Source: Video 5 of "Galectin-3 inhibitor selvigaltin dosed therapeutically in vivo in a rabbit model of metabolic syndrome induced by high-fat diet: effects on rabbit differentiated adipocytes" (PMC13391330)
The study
Male New Zealand White rabbits got a regular or high-fat diet for 12 weeks; some high-fat animals received oral selvigaltin (0.3, 1.0 or 5.0 mg/kg) in the last four weeks. Preadipocytes from their visceral fat were differentiated into adipocytes in culture for 10 days and imaged live.

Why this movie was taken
It is one of the mitochondrial time-lapses, judging by the green signal. MitoTracker Green (200 nM) labels mitochondria. Single panel, 63x oil objective, widefield microscope. The donor group is not labelled: file order could mean high-fat diet plus 5.0 mg/kg, or regular diet plus vehicle if files are alphabetical. The movie lasts 180 s; 13 frames fit one every 15 s, although the methods also mention 5 s. No scale bar. The authors tracked distinct mitochondria away from the nucleus.

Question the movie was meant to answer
How do individual mitochondria look and move in these adipocytes over three minutes?

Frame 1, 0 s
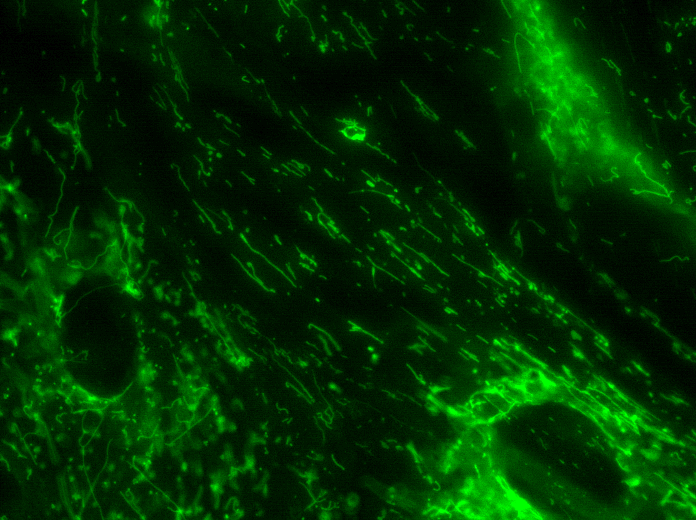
These are visceral-fat preadipocytes differentiated in culture into adipocytes, seen through their mitochondria. In cells generally, kinesin and dynein carry mitochondria along microtubules via Miro/TRAK adaptors, while mitofusins and OPA1 fuse them and Drp1 divides them. In fat cells this remodelling helps match fatty-acid oxidation and ATP supply to lipid storage. The movie asks how single mitochondria move and change shape over three minutes; the study asks whether diet and galectin-3 inhibition alter that, but this donor's group is unknown. MitoTracker Green mainly reports where mitochondria are and their shape, and is a poor gauge of membrane potential once bound.

At the start, the mitochondrial population is mixed: dots, short rods and long threads, mostly separate in the thin, spread cytoplasm. There the rods lie parallel to the cell's long axis, probably following microtubules. Mitochondria crowd around two large dark ovals, most likely nuclei, though lipid droplets could also exclude the dye; the few rods across the lower one probably lie above or below it. Haze there and in the neighbouring cell suggests thicker cytoplasm out of focus. One compact ring of mitochondria may encircle a small lipid droplet or be a curled organelle. Mixed lengths alone cannot show whether fission or fusion dominates.

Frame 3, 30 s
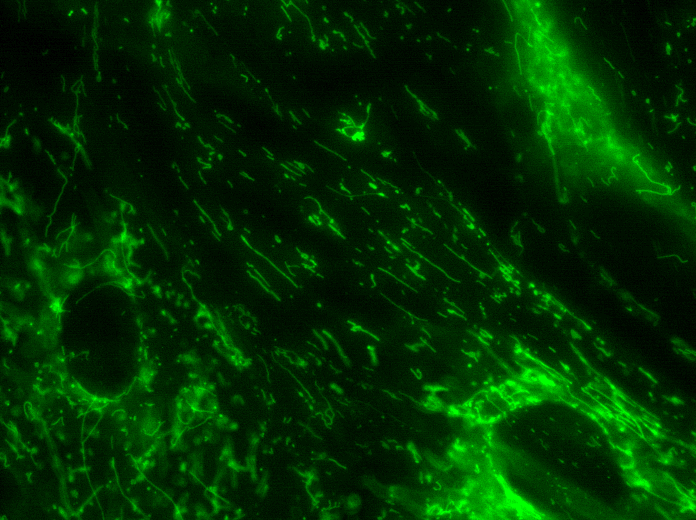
The mitochondria are rearranging independently inside cells that otherwise hold still: both dark ovals and the cell outlines keep their places while rods and threads around them shift, so this is intracellular movement and not cell migration. In the thin cytoplasm, most rods keep their alignment with the cell's long axis, and several threads are displaced along it, one of them sliding toward the lower oval, as expected if motors pull them along microtubules. Others bend, and one develops a hooked end, perhaps where part of it is held back. Beside the lower oval, threads of the bundle separate, and one reaches outward from it by 30 s.

The compact ring changes most clearly: by 15 s a thin arm runs from one corner of it to a small curled mitochondrion that lay apart at 0 s, and this bridge persists at 30 s. Thin tubules pulled from mitochondria by the kinesin KIF5B can reach and join others in cultured cells (PMC7478960), but here contact and continuity look alike. The reach favours a flexible tangle over a stable coat around a droplet, though a droplet inside remains possible. Some threads look shorter or newly separated, but with 15 s gaps and movement through focus, these cannot be called fission or fusion.

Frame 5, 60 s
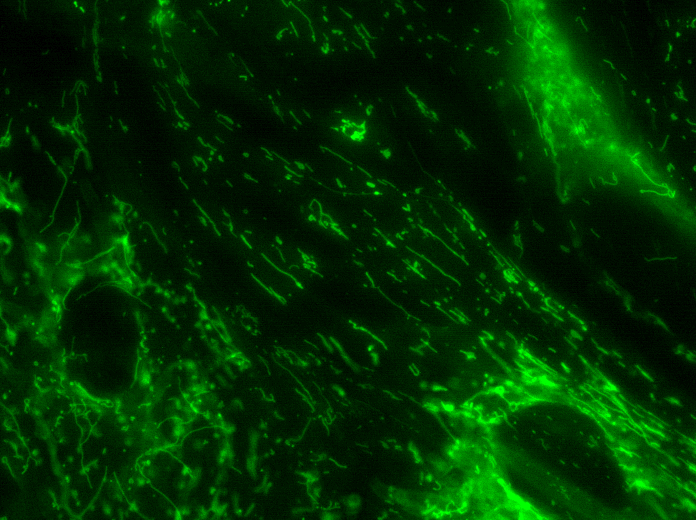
The mitochondria keep sliding along the cells' long axes while changing shape locally, and the nuclei or droplets and the cell outlines stay put. In the bundle beside the lower oval, threads shift lengthwise and spread further along the cell by 60 s, and this bundle rearranges faster than the other regions. This fits motor-driven transport on microtubules, though the tracks are unlabelled. Many neighbours barely move, so transport is selective, perhaps because some mitochondria are tethered.

In the thin cytoplasm, a long thread that was continuous from 0 to 30 s is split by 45 s into a short, bright rod and a longer one, and the gap is still clear at 60 s while surrounding rods stay sharp. This is a good candidate for fission, which in cells is usually carried out by Drp1. Two mitochondria that had overlapped end to end could part in the same way, so it is not proof.

The compact tangle's bridge is still there at 45 s but gone by 60 s, leaving the small mitochondrion at its far end where it had been from the start. The thin bridge may have snapped or retracted; thin tubules elsewhere do extend and then disconnect under tension (PMC10998583). This again favours a flexible tangle. The hooked thread curls toward a loop, as changing pulls at different points could produce.

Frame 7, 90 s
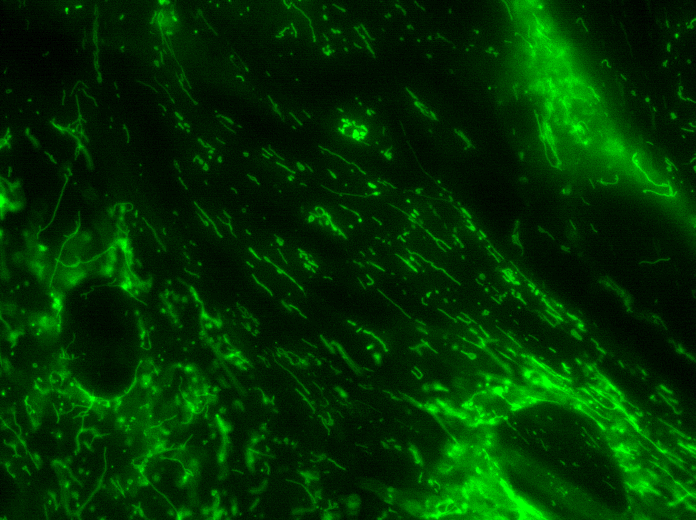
Mitochondria keep working against local pulls, and one clear event is at the edge of the neighbouring cell. There, a long, slightly blurred thread still runs out to a spot at 75 s, but it is gone by 90 s, and the shorter threads behind it now meet in a hairpin. The spot, present since 0 s, stays behind. The long thread may have let go and doubled back, or it may have left focus while two neighbours met at their tips.

Beside the lower oval, threads spread further outward along the cell axis while others bow into curves, as though pushed or held at one end. Over that oval, a fine thread is lengthening inward from the rim, as pulling at its tip would produce. The hooked thread's open loop collapses, and the compact tangle stays in one main piece but looks beaded, with no new arm.

In the thin cytoplasm, one end of a long rod is replaced by two short pieces in line with it, separated by gaps, which could be Drp1-driven division or pieces sliding apart. The opposite also appears: two rods lying in line at 75 s look like one continuous thread at 90 s, as fusion or simple end-to-end contact would. The long curved thread below the upper oval is no longer continuous, which weakens the case for stable fusion there.

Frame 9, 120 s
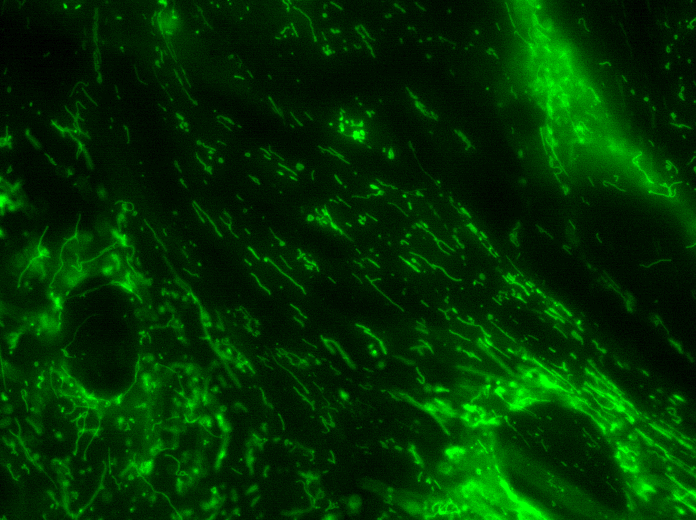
The compact tangle comes apart while mitochondria elsewhere go on being moved and drawn out. Its largest connected piece holds together to 105 s but is roughly half that size or less at 120 s, when it is separate beads and short pieces. The total labelled area hardly falls and dots beside it stay sharp, so real separation is more likely than loss of focus. Fission is a good explanation, although fine links could be too dim to see.

Around the upper oval, the long thread outside it is replaced by 105 s by a similar one further along the same line, within the perinuclear mitochondria. If it is the same organelle, it made a fast lengthwise run, as motor-driven transport would produce. By 120 s it is shorter and bent against a bright spot that was already there. A thread along the oval's upper rim again spans the distance it covered at the start. A short spur at the oval's side has become a fine, curved thread across its face, probably drawn out above or below the oval. To its other side, segments form a long, nearly continuous line, but alignment could mimic fusion.

In the neighbouring cell, one limb of the hairpin reaches the edge spot by 120 s. In the thin cytoplasm, the two rods that looked joined at 90 s lie side by side at 105 s, so that join was probably only contact.

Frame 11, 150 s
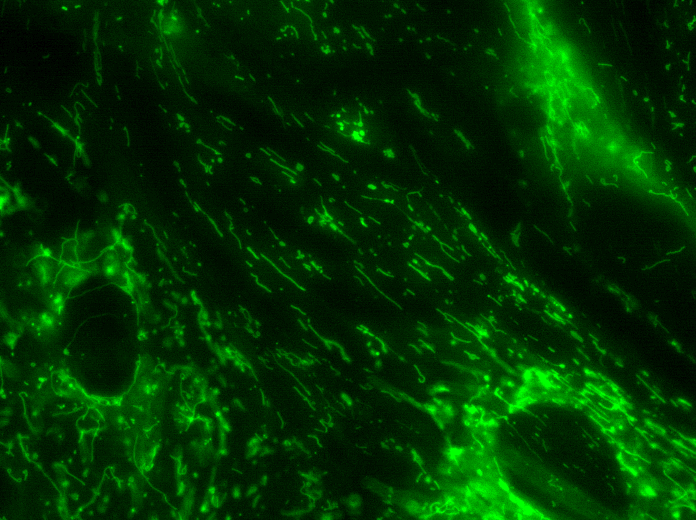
Mitochondria keep swapping between stretched and slackened shapes while cell outlines and both ovals stay put, as expected if transport keeps pulling and releasing them. The fine thread over the upper oval now arches most of the way across its face. Another, over the lower oval, has grown inward from the rim to nearly four times its 60 s length. Such gradual, one-way lengthening fits a tubule pulled along a track better than a jump in focus. Above the upper oval, one upright thread has given way to a long one sweeping sideways, while another stays upright.

The long line beside this oval persists at 135 s but by 150 s has a clear gap. Aligned neighbours drifting apart explain this as well as fission does, and stable fusion looks less likely.

Beside the lower oval, straight parallel threads become shorter-looking, bent and looped, probably from lost tension or opposing pulls. In the neighbouring cell, one edge thread passes the edge spot and reaches further out, in beaded form. At its opposite edge, a folded thread has come apart into two, and the outer one now stretches outward along the cell.

The compact tangle stays broken up: its dots have drifted further apart, and one remaining piece has put out a new thin thread. The loss of connections seen at 120 s has therefore lasted.

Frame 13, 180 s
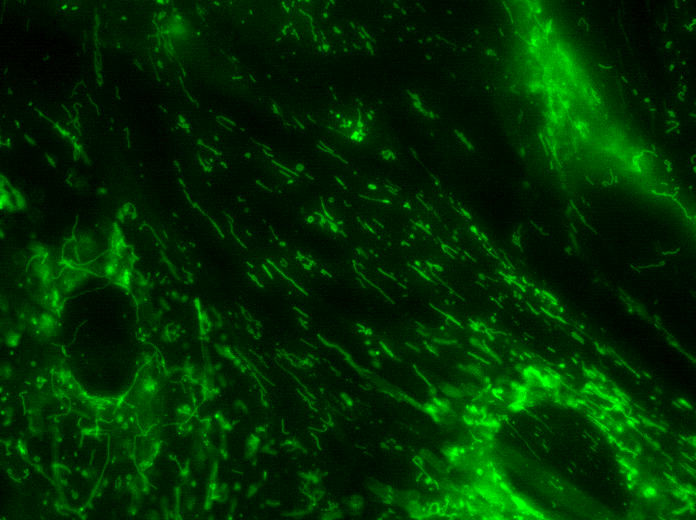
Mitochondria are still being pulled along the cell axis and released while the cells hold still. In the thin cytoplasm, a long, bent thread advances toward the lower oval by 165 s and straightens, then moves little by 180 s. Its leading end had already come about this far at 60–90 s and then pulled back, so this is to-and-fro motion. Kinesin and dynein taking turns could produce it. The thread's outer part had met a parallel neighbour at about 90 s and stayed forked with it; the two now form one smooth line, which makes this the best candidate for fusion, though overlap remains possible. Nearby, the two rods that parted at 45 s now lie side by side and slide past each other, so their separation has lasted.

The fine thread over the upper oval shortens to a wavy piece at one side, so it slackened, pulled back or left focus. The thread over the lower oval keeps its length. Beside the upper oval, long curved threads appear, while the gapped line separates further, leaving an upright rod. At the neighbouring cell's edge, the beaded thread is gone by 165 s, and a straight thread lies farther out, still there at 180 s. Its outer part probably detached and ran outward.

The compact tangle remains scattered pieces around a bright remnant. Over three minutes, selective transport and reversible reaching dominate, with a few separations that last.

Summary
These cells keep their mitochondria as a mixed population of dots, rods and threads, and move individual members while cell outlines and nuclei (probably the two dark ovals) stay put. In cells generally, kinesin and dynein pull mitochondria along microtubules, while fusion and fission reset their length. Here most rods in the thin cytoplasm lie along the cell axis from 0 s, and some slide along it while many neighbours barely move. A compact tangle is bridged to a small neighbouring mitochondrion at 15–45 s, loses the bridge by 60 s, and breaks into separate pieces at about 120 s that do not rejoin. A long thread in the thin cytoplasm parts at 45 s and stays parted. In the neighbouring cell, an edge thread is lost at 90 s, another reaches past the edge by 150 s, and a thread lies still farther out at 165 s. Fine threads lengthen across both ovals; the one over the upper oval is shorter again by 180 s. Probably motors pull while tethers hold. In the thin cytoplasm, the number and typical length of mitochondria in focus show no clear lasting trend.

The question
The movie answers partly. Individual mitochondria range from dots to long, bent threads. They move unequally: many stay nearly still, some slide back and forth along the cell axis, and others bend, fold or extend and withdraw. The bundle beside the lower oval rearranges fastest for most of the movie. The 0, 60 and 180 s frames show the range of shapes and the axial alignment. The 30 and 45 s frames show the best fission candidate, 105 and 120 s the tangle's break-up, and 90 and 150 s the renewed reach in the neighbouring cell. Intervals of 15 s, one focal plane and no scale bar prevent reliable speeds, identities or fission and fusion counts. With one field from an unknown donor group, the movie says nothing about diet or selvigaltin.

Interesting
1. The cells are spread and fibroblast-like, without the many round dye-free spaces expected of droplet-filled adipocytes. Differentiation may be incomplete or uneven. Confidence is moderate to low, because droplets are unlabelled and thin cytoplasm hides small ones. Test: stain neutral lipid, perilipin and DNA in the same field.

2. Mitochondrial organisation differs between regions: mostly aligned rods in the central thin cytoplasm, but more curved, tangled threads around the upper oval. Microtubule layout or cell thickness could set this. I am confident of the difference but not of its cause. Test: image labelled microtubules with mitochondria in three dimensions, then depolymerise them with nocodazole.

3. The compact tangle goes from one main connected piece to scattered beads within one 15 s interval, while its surroundings stay sharp and the rest of the cytoplasm does not fragment. This suggests a local trigger, such as damage, light stress or a contact with another organelle. The break-up is clear at this resolution; fission and its trigger are guesses. Test: image Drp1, endoplasmic reticulum and lysosomes with a potential-sensitive dye, and photoactivate a mitochondrial matrix protein to see whether the pieces are still connected.

